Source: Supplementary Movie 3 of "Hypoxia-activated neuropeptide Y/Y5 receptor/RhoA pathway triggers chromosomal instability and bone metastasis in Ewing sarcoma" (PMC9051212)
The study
The authors ask how tumour hypoxia and NPY signalling through its receptor Y5R relate to metastasis in Ewing sarcoma, using mouse xenografts, sarcoma cell lines, and CHO-K1 hamster ovary cells, which normally express negligible NPY and NPY receptors, as a host for introduced receptors.

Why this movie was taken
To look at early events after Y5R expression is switched on. CHO-K1 cells were transiently transfected with Y5R fused to EGFP; cells with EGFP or with other NPY receptors fused to EGFP were filmed for comparison. Fields with EGFP-positive cells were chosen 4 h after transfection and imaged live for up to 96 h in bright field and fluorescence. This file is a single greyscale panel with a dark background, apparently the fluorescence channel, where brightness reports Y5R-EGFP. It has 13 frames; the frame interval is not given, and no clock or scale bar is visible in the first and last frames.

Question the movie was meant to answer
How does a cell expressing Y5R-EGFP go through division, and what becomes of it afterwards?

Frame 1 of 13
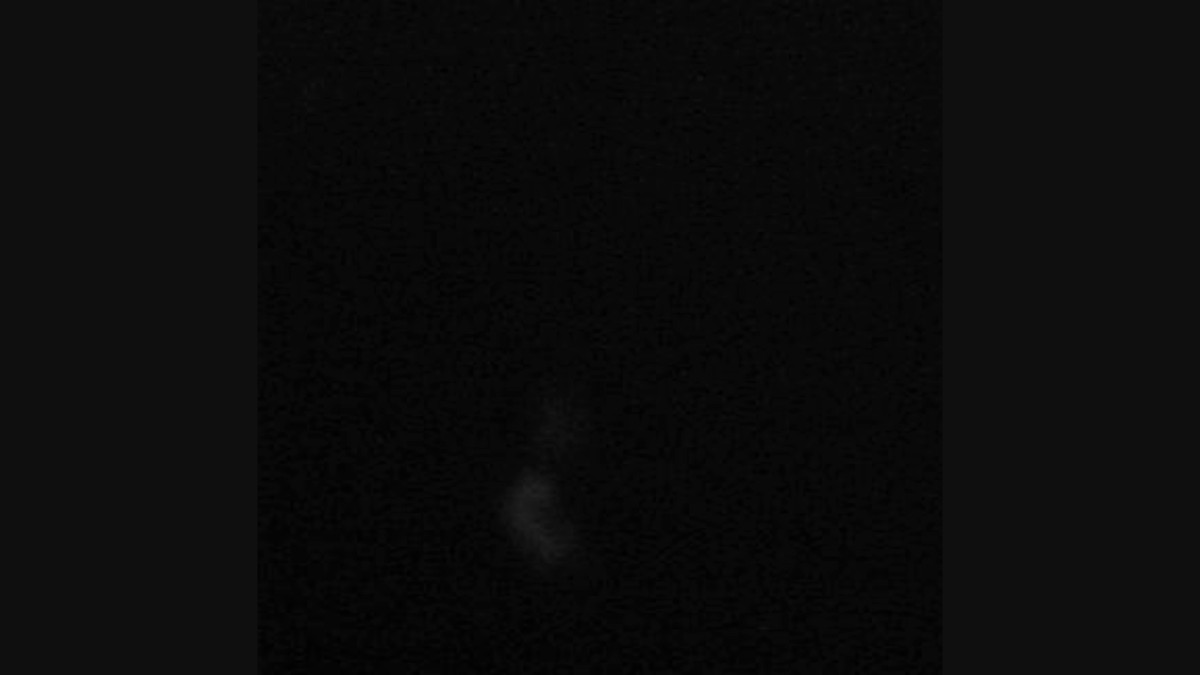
A CHO-K1 cell has begun making Y5R-EGFP, a receptor it normally barely expresses, and the experiment asks whether it can still complete division. Y5R is a seven-pass G-protein-coupled receptor that is known to act mainly through Gi/o. It is made in the endoplasmic reticulum, processed through the Golgi and delivered to the plasma membrane, so EGFP can report receptor anywhere along that route. Because CHO-K1 cells make little NPY, any effect here would probably reflect the abundant receptor itself or traces of ligand in the medium. Normally these cells spread on the substrate in interphase, round up for mitosis, then pinch in two with an actomyosin ring under RhoA control and separate into daughters with one nucleus each.

At this point the receptor load is low: one cell carries weak, diffuse signal, and a still fainter patch beside it is either a second expressing cell or a thin extension of the first. The brighter cell is elongated and bent rather than round, which fits an adherent interphase cell. Its curved signal could be receptor in secretory membranes around an unlabelled nucleus, but the frame resolves neither nucleus nor membrane, so ploidy and cell-cycle stage remain unknown.

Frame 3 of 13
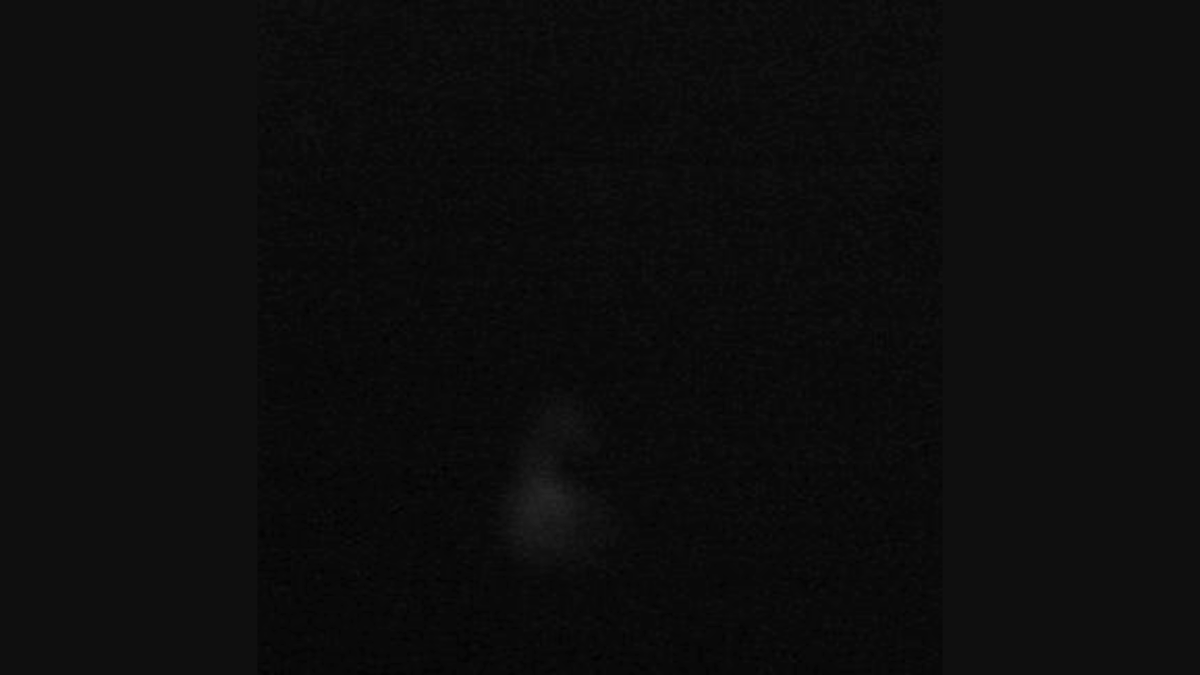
The expressing cell is still in interphase by its shape, spreading and remodelling on the substrate as Y5R-EGFP slowly builds up. The bent, narrow cell has become a broad body with a dim flank on one side, so receptor now marks a wider area and is only slightly brighter at its centre. That fits continued synthesis combined with receptor moving out through the secretory membranes. Flattening alone would also spread the signal, but the summed receptor signal rises while the neighbour's does not, so a modest real gain is likely, even with softer focus and a slightly raised background.

The faint neighbouring patch is now joined to the main body by a continuous dim band, which appeared first as a weak column and then persisted. The patch keeps its own brightness peak, with the band a little dimmer between the two. This fits a second, weakly expressing cell touching or overlapping the first at least as well as an actin-driven protrusion of the same cell, and blur would help close a narrow gap. The cell shows neither compact mitotic rounding nor a cleavage furrow, so division has not visibly begun.

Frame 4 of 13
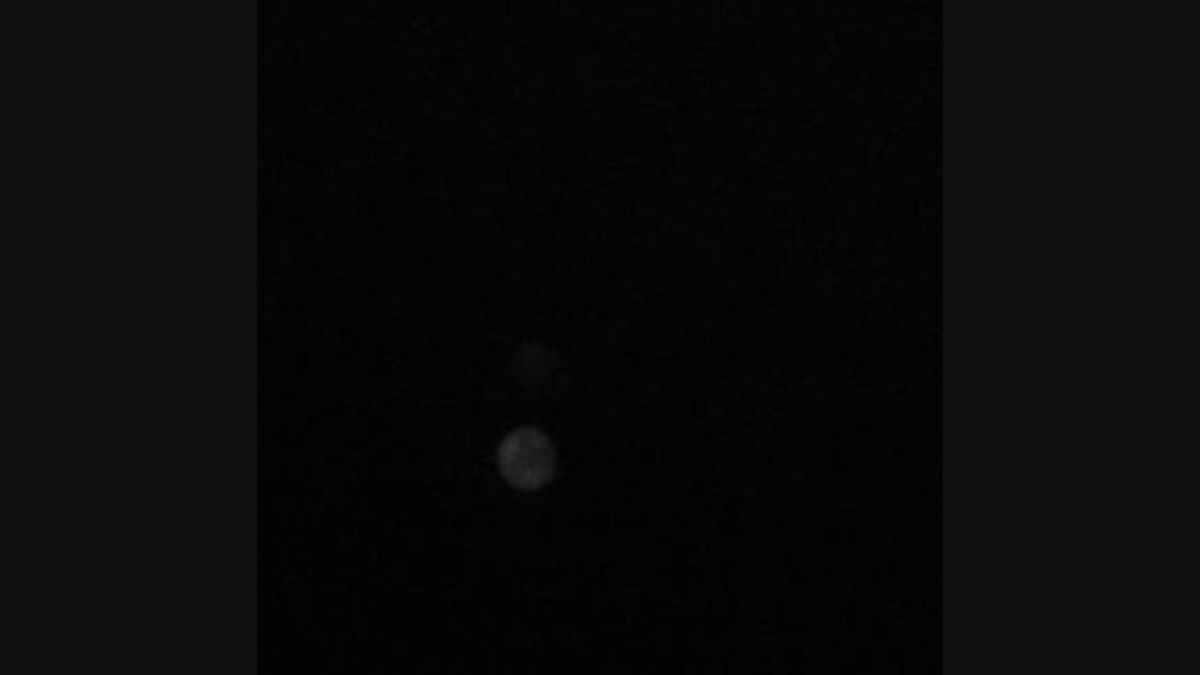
The Y5R-EGFP cell has pulled in its spread body and rounded up, most likely to enter mitosis. Between these two frames the broad, irregular cell became a compact, smooth-edged, nearly circular one. In dividing animal cells, Cdk1 activity loosens focal adhesions (PMC9106588) while Ect2 and RhoA drive myosin tension in the cortex (PMC3763371), and osmotic pressure pushes outward against it, making room for the spindle. Detachment under stress or early death could also round a cell, but it shows no blebs or fragments. With chromosomes unlabelled, only a furrow would settle it.

The receptor looks brighter because the same pool is packed into a smaller, thicker cell, and sharper focus may add to this, so new synthesis need not be large. Its patchy signal, stronger along one flank and at one end, probably reflects internal membranes.

The faint neighbour now sits apart across a dark gap at about its earlier brightness, which supports a second, weakly expressing cell rather than a protrusion of this one.

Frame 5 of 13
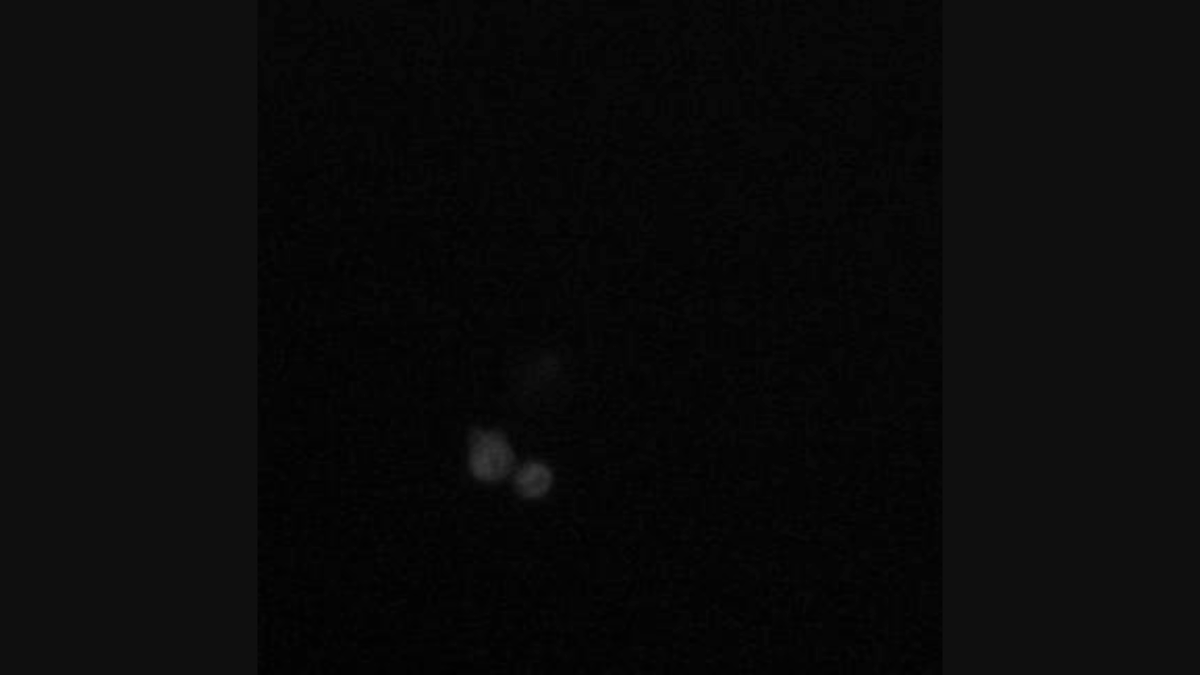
The Y5R-EGFP cell has cleaved, so the rounding seen earlier was most likely mitotic. One sphere has been replaced by two smaller rounded bodies lying side by side, both carrying receptor at similar brightness. In animal cells the anaphase spindle directs Ect2 and RhoA to the equator, where an actomyosin ring pinches the cell; here, anaphase and ingression fell between frames. Receptor-bearing membranes were evidently shared between the two, as expected when ER and Golgi are partitioned at division.

The bodies are only narrowly separated, and an intercellular bridge would be too thin and dim to see, so furrowing looks complete but abscission is unproven. If the bridge persists, they could still fuse back into one binucleate cell.

One daughter looks larger, with a dim bulge on its far side, perhaps a polar bleb or early respreading. Unequal cleavage or differing flattening could explain the size mismatch; chromosome segregation remains unseen. The faint neighbour stays separate, supporting a second cell.

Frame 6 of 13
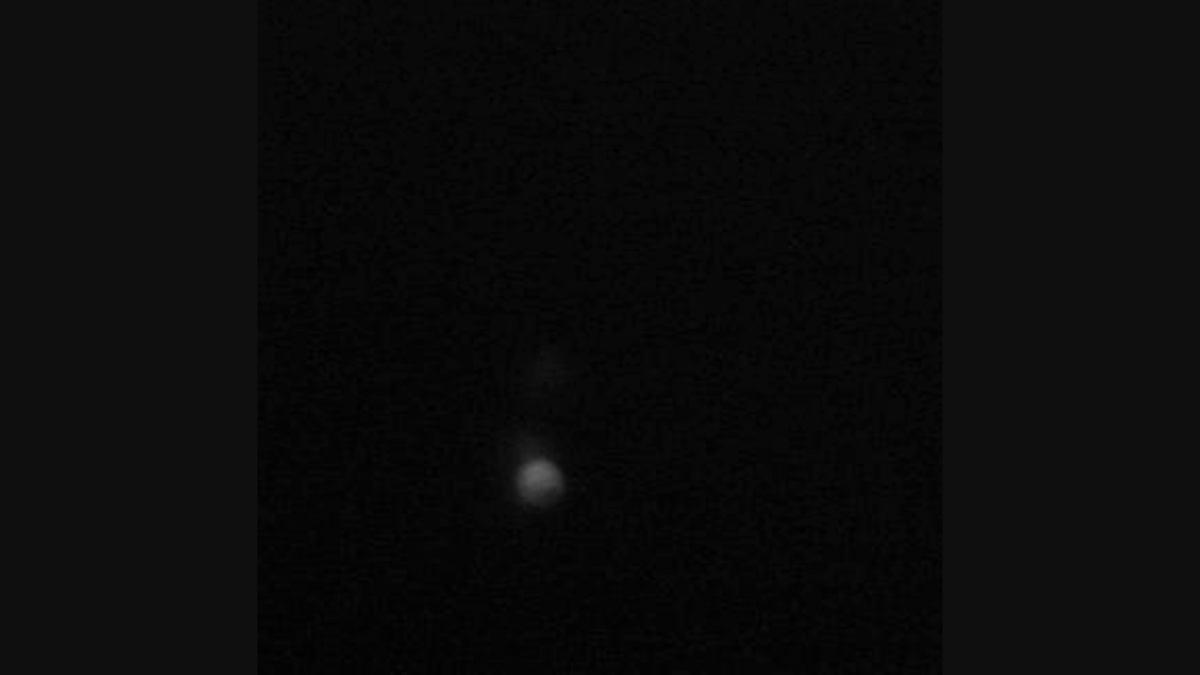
The two Y5R-EGFP daughters no longer lie side by side, and the leading reading is that they have come back together, which would mean cytokinesis failed after the furrow had closed. One rounded cell now sits near the smaller daughter's former place, nearly twice as bright as either daughter while the neighbour's brightness is unchanged. It holds about twice the smaller daughter's signal, so receptor from both daughters probably now lies in one line of sight.

Its size fits full fusion less well. It is between the two daughters in width and about 0.7 times as wide as the mitotic cell, so roughly a third of that volume. One daughter may lie over the other, or a merged cell may already be partly spread in the dim haze on the side where the larger daughter lay. The haze could also be that daughter starting to flatten, or partly out-of-focus light.

In animal cells, the furrow can regress when the intercellular bridge is not stabilised by anillin, septins and the midbody, or when RhoA activity is mis-set. In CHO-K1 cells, Y5R-EGFP is found with active RhoA at leading edges (PMC7928066), so the receptor might disturb RhoA during division, but this is a guess. Fusion would leave one cell with two genomes, probably binucleate, though the nuclei are unlabelled. The faint neighbour stays apart, so it has not joined.

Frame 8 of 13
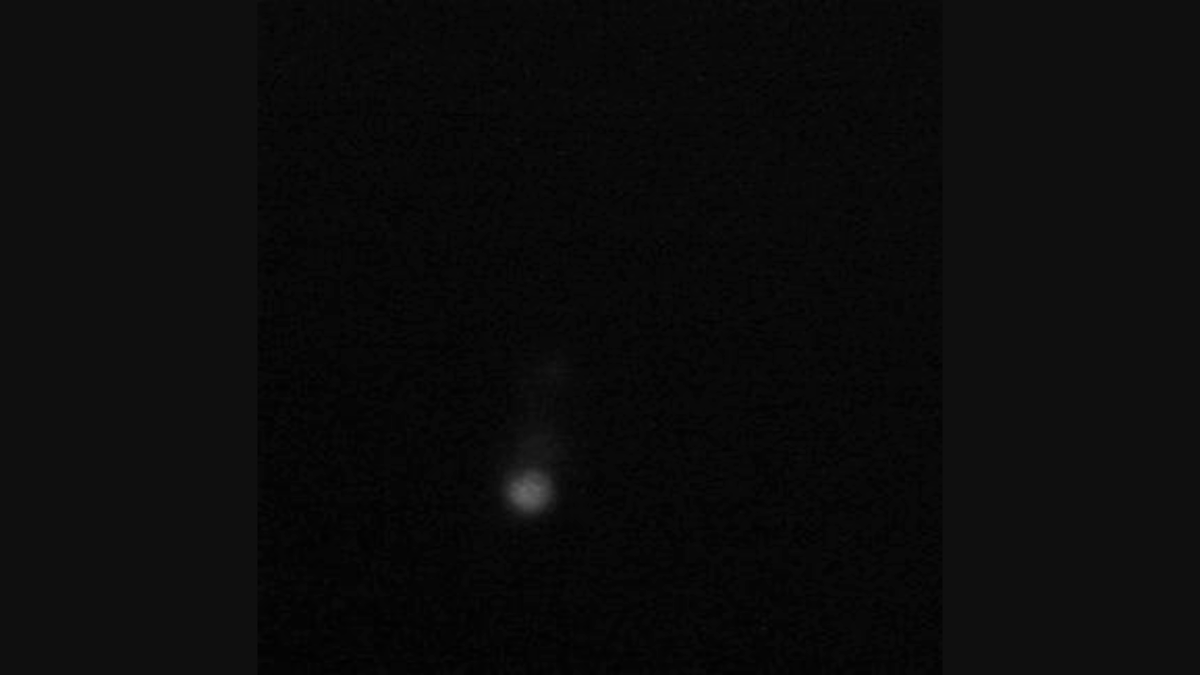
A second receptor-bearing area is spreading out beside the rounded cell, so the divided material is no longer confined to one sphere. The dim haze on the neighbour's side grows with each frame, nearly tripling in signal, and becomes a broad, low body attached to the sphere. This fits either a flattened daughter emerging from beneath or beside the sphere, or one merged cell pushing out a broad lobe while its bulk stays round. Simple out-of-focus light from the sphere would not grow like this, because the sphere itself hardly changes in brightness.

The rounded part keeps its size and compact outline, with only a small drift. A cell leaving mitosis normally rebuilds focal adhesions and flattens as Cdk1 activity falls. Here that seems to have begun on one side only; the rest may still hold high cortical tension or be poorly attached. It shows no blebs or fragments to suggest death.

Y5R-EGFP in the sphere shifts from one side to another and then looks patchy throughout, probably as receptor-bearing membranes rearrange or the loosely held cell turns.

The haze now reaches toward the faint neighbour, but the neighbour keeps its place and brightness with a dimmer zone between, so the spreading body more likely belongs to the divided cell.

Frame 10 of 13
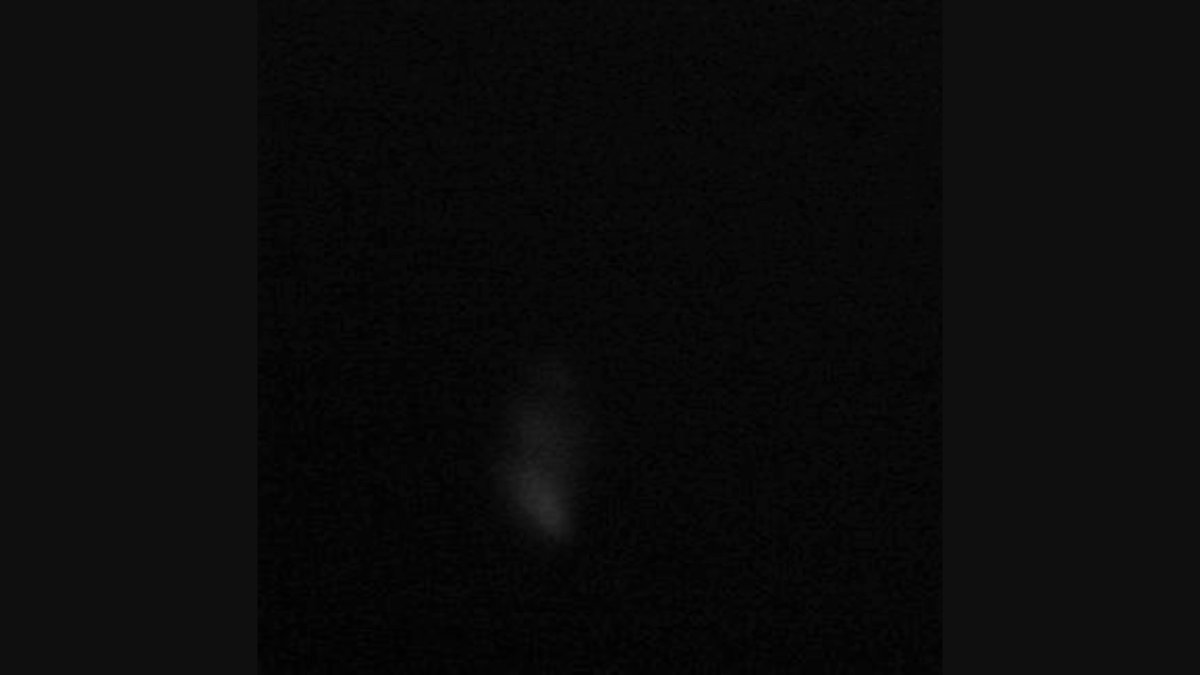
The Y5R-EGFP cell has reattached and flattened, so it probably left mitosis alive, and the stress or poor attachment I raised earlier looks less likely. It first tightened to a smaller, bright core with a dim fringe, while the dim body beside it kept gaining signal. The sphere then gave way to a bright body with one tapered end, still in the sphere's place, next to the broad dim body. In adherent cells, falling Cdk1 activity lets integrin adhesions rebuild while Rac-driven actin pushes the edge outward.

Receptor dims as it spreads through a thinner, wider cell, so dimming need not mean receptor loss; defocus or leakage from a dying cell could contribute, but the polarised shape favours respreading.

The labelled material thus has two parts: a brighter tapered part from the sphere, and a dimmer part continuous in place with the haze that had been growing beside it. They could be two daughters flattening one after the other, which would mean division succeeded, or two lobes of one possibly binucleate cell after furrow regression. No boundary between them is resolved. The dim part's far edge now also merges with the faint neighbour's region, so the cell boundary there is unresolved.

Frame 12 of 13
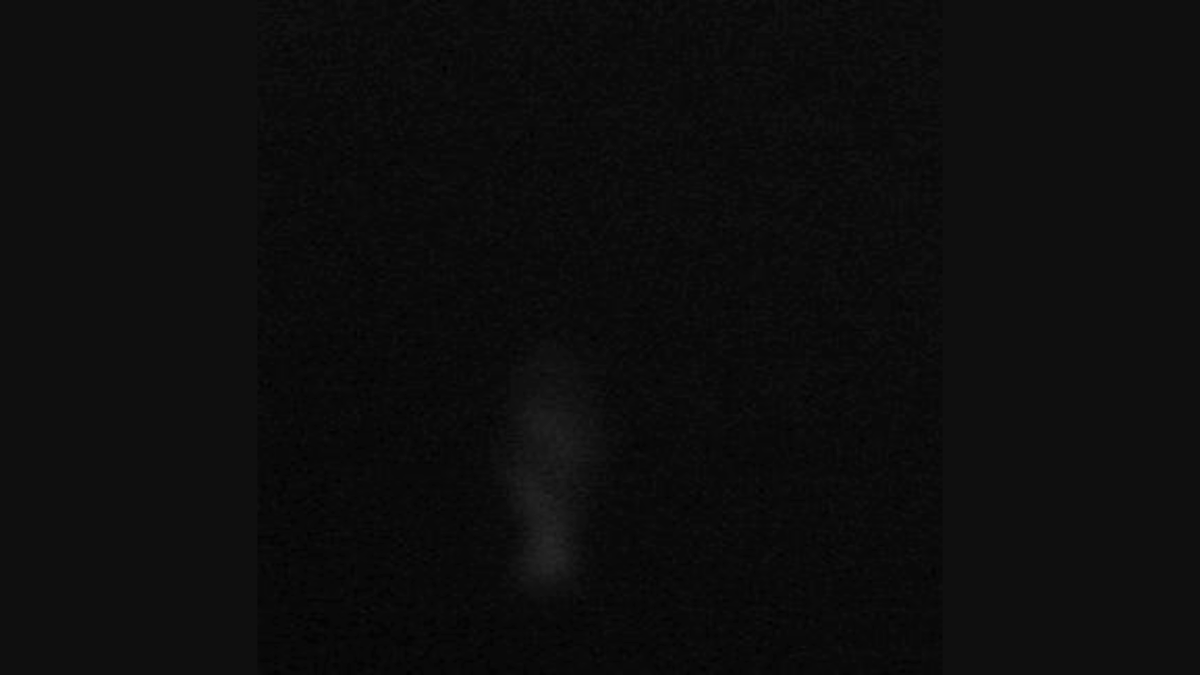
The Y5R-EGFP cell keeps spreading and is now stretching along one axis, as an adherent cell back in interphase would. Its tapered end has advanced by nearly one mitotic-cell diameter, mostly in the first of these two intervals, and becomes blunt and slightly widened, with a narrower waist just behind it. Actin polymerisation with new adhesions at that tip probably pulls the cell out, while the rest stays anchored.

Receptor signal dims at the former bright end and evens out along the length, mostly as expected from a pool shared through a longer, thinner cell; bleaching or defocus may contribute. There is no sign of fragmentation.

A slightly darker zone briefly separates the tapered part from the broad part, well away from the waist near the tip. This supports two flattened daughters lying in contact, with the waist belonging to just one of them. Signal then runs continuously across that zone, but the whole frame is also softer, so the loss of the gap does not show that the two parts share one cytoplasm. One elongated, possibly binucleate cell with two lobes still fits. The dimmest far end still merges with the neighbour's region.

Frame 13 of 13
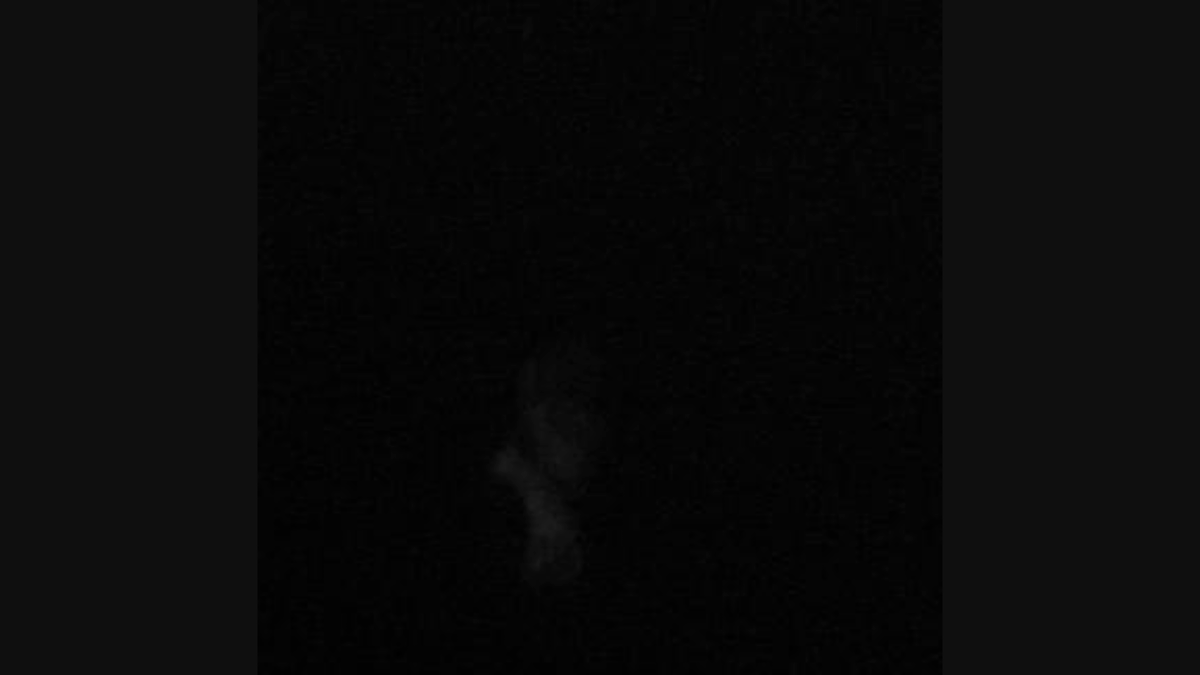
The Y5R-EGFP signal now resolves into two flattened bodies plus the faint neighbour beyond them, so the single elongated cell I described was more than one cell or one deeply two-lobed cell. The brighter body is slender, with one broad, fan-like end and a narrow arm at the other, as expected of an adherent, polarised cell exploring the substrate with actin-driven protrusions. A gap close to background separates much of it from a dimmer, broader body beside it, though they still touch near the base of the arm. Sharper focus may have exposed this boundary rather than the cells having just parted. The fan and the dimmer body each contain a dim oval that could be an unlabelled nucleus, which is a guess.

The dimmer body lies where receptor signal had been spreading beside the rounded cell, and a fainter patch remains beyond it at the neighbour's place. It is therefore more likely derived from the divided cell than the neighbour itself, although the two dim regions touch. It could be the second daughter, which would mean division succeeded and the earlier sphere was one daughter beside or over the other. If the remaining contact is an open cytoplasmic bridge, these are two lobes of one cell and cytokinesis failed. Fusion is weakened by this frame, not excluded. The cells appear alive, with no fragmentation, but only labelled nuclei and membranes would show whether either is binucleate.

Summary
An adherent animal cell rounds for mitosis by loosening its adhesions and tensing its cortex, cleaves with a RhoA-driven actomyosin ring, then cuts the remaining bridge and respreads. The frame interval is unknown, so times are frame numbers. The CHO-K1 cell carried weak, slowly rising Y5R-EGFP while spread and remodelling (frames 1–3), then became nearly spherical (frame 4), most likely in mitosis. By frame 5 it had become two rounded bodies, both carrying receptor, so the furrow had closed at least to a thin bridge. In frame 6 one bright sphere with a dim haze replaced them, through either furrow regression or one daughter moving over or beside the other. The sphere stayed round through frame 9 while the haze grew almost fourfold in signal into a broad, low body. By frame 10 the sphere too had flattened. It stretched through frame 12, and frame 13 resolved two flattened bodies, still touching, with the faint neighbour beyond. Receptor was most concentrated while cells were compact and dimmed as they spread, with no fragmentation, so the labelled cells appear to have survived.

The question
A Y5R-EGFP cell enters division and forms a furrow: frame 4 shows rounding and frame 5 two bodies. The authors describe this film as cytokinesis failure leading to polyploid cells, and the return to one sphere in frame 6 is the event that supports them: daughters that re-merge would survive as one cell with two genomes. In a Y1R-EGFP cell filmed for comparison, two daughters instead flattened side by side in the frame after cleavage and stayed visible. This fluorescence panel alone does not prove failure. The second body that grows beside the sphere and remains in frame 13 probably comes from the divided cell, as either a separate daughter or a lobe of one cell. Nuclei are unlabelled, so ploidy is unseen, and one cell cannot show that Y5R caused the outcome.

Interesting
First, the frame 6 sphere is only about 0.7 times as wide as the mitotic cell in frame 4, so roughly a third of its volume, yet it carries about twice the smaller daughter's receptor. Overlapping daughters would look like this; a fully fused cell should regain the volume unless part of it lies in the haze. In the authors' other Y5R-EGFP film, two abutting lobes come to share one oval outline and later show as two again, so one outline need not mean fusion. Z-stacks with membrane and histone labels would decide.

Second, part of the divided cell stays round for four frames while its other part spreads, unlike the prompt, paired flattening in the Y1R film, although frame intervals may differ. Y5R-EGFP in CHO-K1 cells is found with active RhoA (PMC7928066), so prolonged RhoA activity might keep the cortex tense and disturb the bridge, but this is speculative. A RhoA FRET sensor, with ROCK inhibition timed after furrowing and EGFP-only controls, would test it.

Third, the frame 5 daughters differ about 1.7-fold in area, against about 1.2-fold in the Y1R film, and one has a dim bulge. Polar blebs normally relieve pressure differences between the two halves, and unequal pressure can destabilise a furrow (PMC8065111), so the bulge could be a response to such imbalance. Tilt or early respreading could look the same. Confidence is low. Faster imaging with labelled myosin and anillin, plus volume measurements across many divisions, would tell.

